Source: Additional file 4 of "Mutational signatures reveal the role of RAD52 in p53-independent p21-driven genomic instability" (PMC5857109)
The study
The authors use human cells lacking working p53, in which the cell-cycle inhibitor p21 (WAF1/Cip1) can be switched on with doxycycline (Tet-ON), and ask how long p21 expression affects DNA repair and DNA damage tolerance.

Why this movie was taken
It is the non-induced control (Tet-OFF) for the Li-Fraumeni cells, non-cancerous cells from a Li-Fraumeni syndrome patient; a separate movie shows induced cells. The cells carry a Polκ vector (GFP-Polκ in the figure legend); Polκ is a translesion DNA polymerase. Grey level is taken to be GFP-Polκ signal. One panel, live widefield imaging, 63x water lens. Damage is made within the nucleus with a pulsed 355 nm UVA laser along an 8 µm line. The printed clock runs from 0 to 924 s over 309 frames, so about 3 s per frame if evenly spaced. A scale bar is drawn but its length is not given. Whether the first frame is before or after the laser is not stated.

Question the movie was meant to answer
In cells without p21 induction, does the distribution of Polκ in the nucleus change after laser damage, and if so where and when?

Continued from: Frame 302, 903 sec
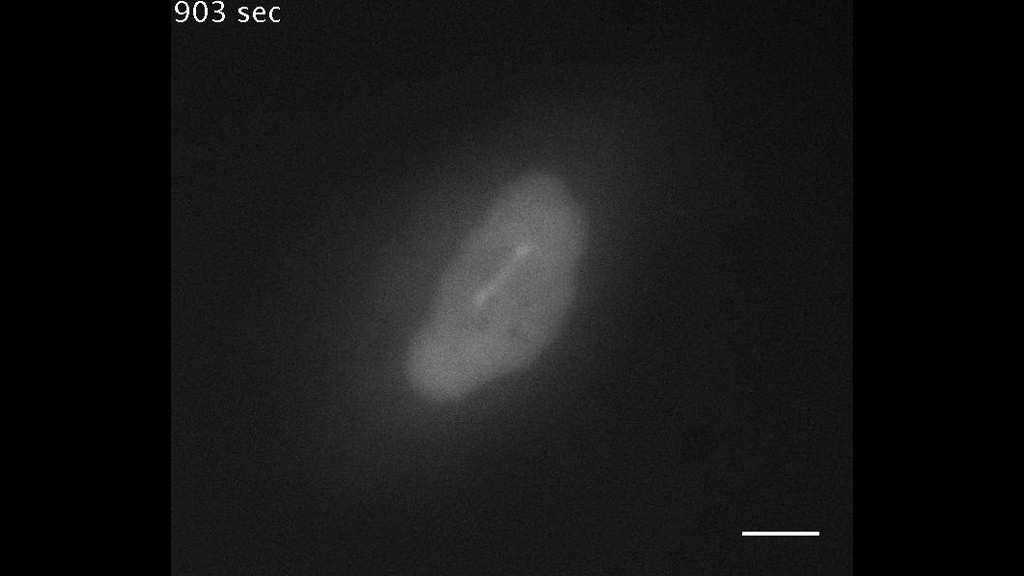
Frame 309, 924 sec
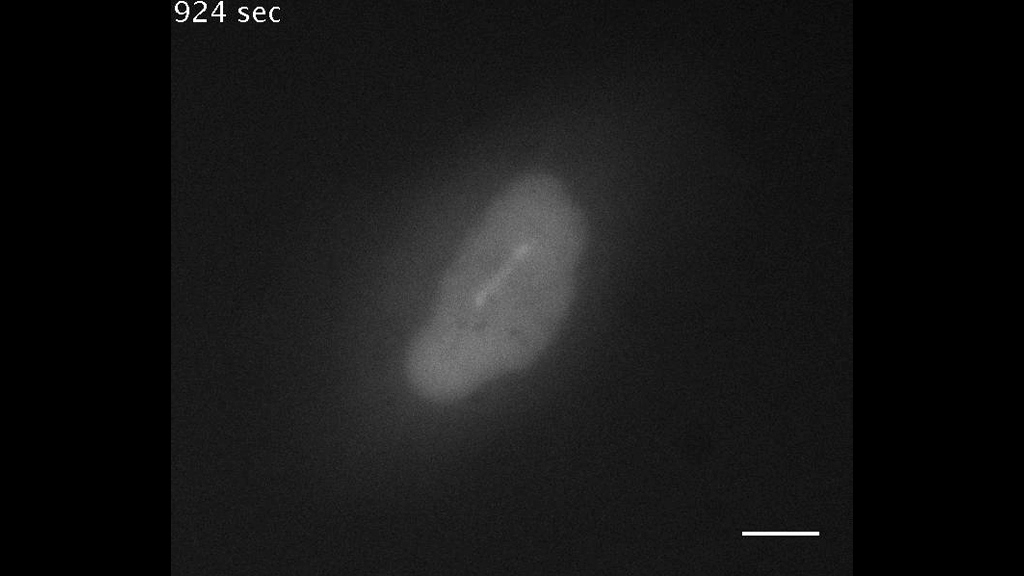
Polκ does not measurably change its hold on the damaged chromatin over these last 21 seconds: the faint line keeps its place, length and strength, with one end patch still slightly richer. Any release over this interval is therefore too slow to detect, in line with the near-steady state already described.

The notch near the far end of the nucleus deepens again while the line stays straight, so the envelope is still flexing, probably under cytoskeletal force, without pulling on the lesion-bearing chromatin.

Across the movie, without induced p21, Polκ moves from a diffuse nuclear pool onto the laser line within seconds, peaks at roughly 100 seconds and declines over many minutes, leaving a remnant about 15 minutes after damage. This shows recruitment and lasting retention, but not whether Polκ is synthesising DNA or which partner holds it. p21's effect can be judged only against the induced cells.

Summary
GFP-Polκ starts as a mostly mobile nuclear pool in a cell without induced p21 or working p53. Between 12 and 15 s the laser fires, and GFP bleaches in a band across the nucleus. By 18 s diffusion has largely refilled the band, and a thin line of Polκ already rises above the nucleoplasm, so damaged chromatin is capturing it. The line strengthens fastest over the next 30 to 40 s and reaches a plateau at about 100 to 120 s, while the rest of the pool mixes. Until about 320 s its ends fade only as fast as the bleaching nucleoplasm and only the middle loses more; meanwhile the line lengthens by about 12% and kinks. After about 320 s Polκ clearly leaves: the line loses about two thirds of its excess by 669 s while the nucleoplasm dims by 15%, and it shortens by about a fifth, as the nucleus shortens by only about 5%. Loss slows after 669 s and nearly stops by about 800 s, with a faint, continuous line still present at 924 s. In other work, PCNA, often ubiquitinated, anchors Polκ, and stable p21 blocks the gathering of Polκ into foci after UV by binding PCNA (PMC3737556). PCNA is a probable anchor here, but it is not imaged.

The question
Yes: without p21 induction, Polκ redistributes from a diffuse nucleoplasmic pool to a narrow line along the laser track. The movie answers where and when clearly for this one cell. The 0 and 12 s frames show no line, 15 s shows the bleached band, and 18 s shows the first enrichment. Accumulation is strong by 99 s, is largely kept relative to the free pool through 318 s, falls to about a third of that level by 786 s and then holds. The exact rate of loss is less certain, because bleaching, a small loss of focus and possible tilt also lower the signal. This movie alone does not show p21's effect, Polκ's anchor or whether it synthesises DNA. In the study's induced Li-Fraumeni movie the line is absent just after the laser, emerges only faintly over the next minute or so and stays weak, while a non-induced Saos2 cell forms a strong line within seconds. That agrees with p21 hindering recruitment, but it is one cell each.

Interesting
First, Polκ is enriched within 3 to 6 s of the laser. In laser-damaged HeLa cells XRCC1 arrives at once and PCNA about 2 to 10 s later (PMC2039748), so this timing fits either XRCC1-linked capture or the first loaded clamps. I am confident of the speed, but not of the mechanism. Co-imaging PCNA, PCNA-binding mutants of Polκ, and XRCC1 loss or PARP inhibition would test this.

Second, the line lengthens and kinks over the first five minutes, then relaxes its bend and shortens as Polκ leaves. Damaged chromatin may relax and recompact, or Polκ may be lost from the outermost lesions. I am fairly sure of the shape change, but tilt could mimic part of it. Three-dimensional imaging with photoactivated histone H2B would separate these.

Third, a remnant persists almost 15 minutes after damage, and after about 800 s it fades no faster than the nucleoplasm. It could be Polκ exchanging at unrepaired lesions or on clamps not yet unloaded, since PCNA exchanges little at laser damage in other work (PMC2039748), or more stably bound molecules. I am sure it persists, but unsure why. Bleaching part of the late line and timing its recovery would distinguish exchange from stable binding, and labelling DNA synthesis would test for ongoing repair.

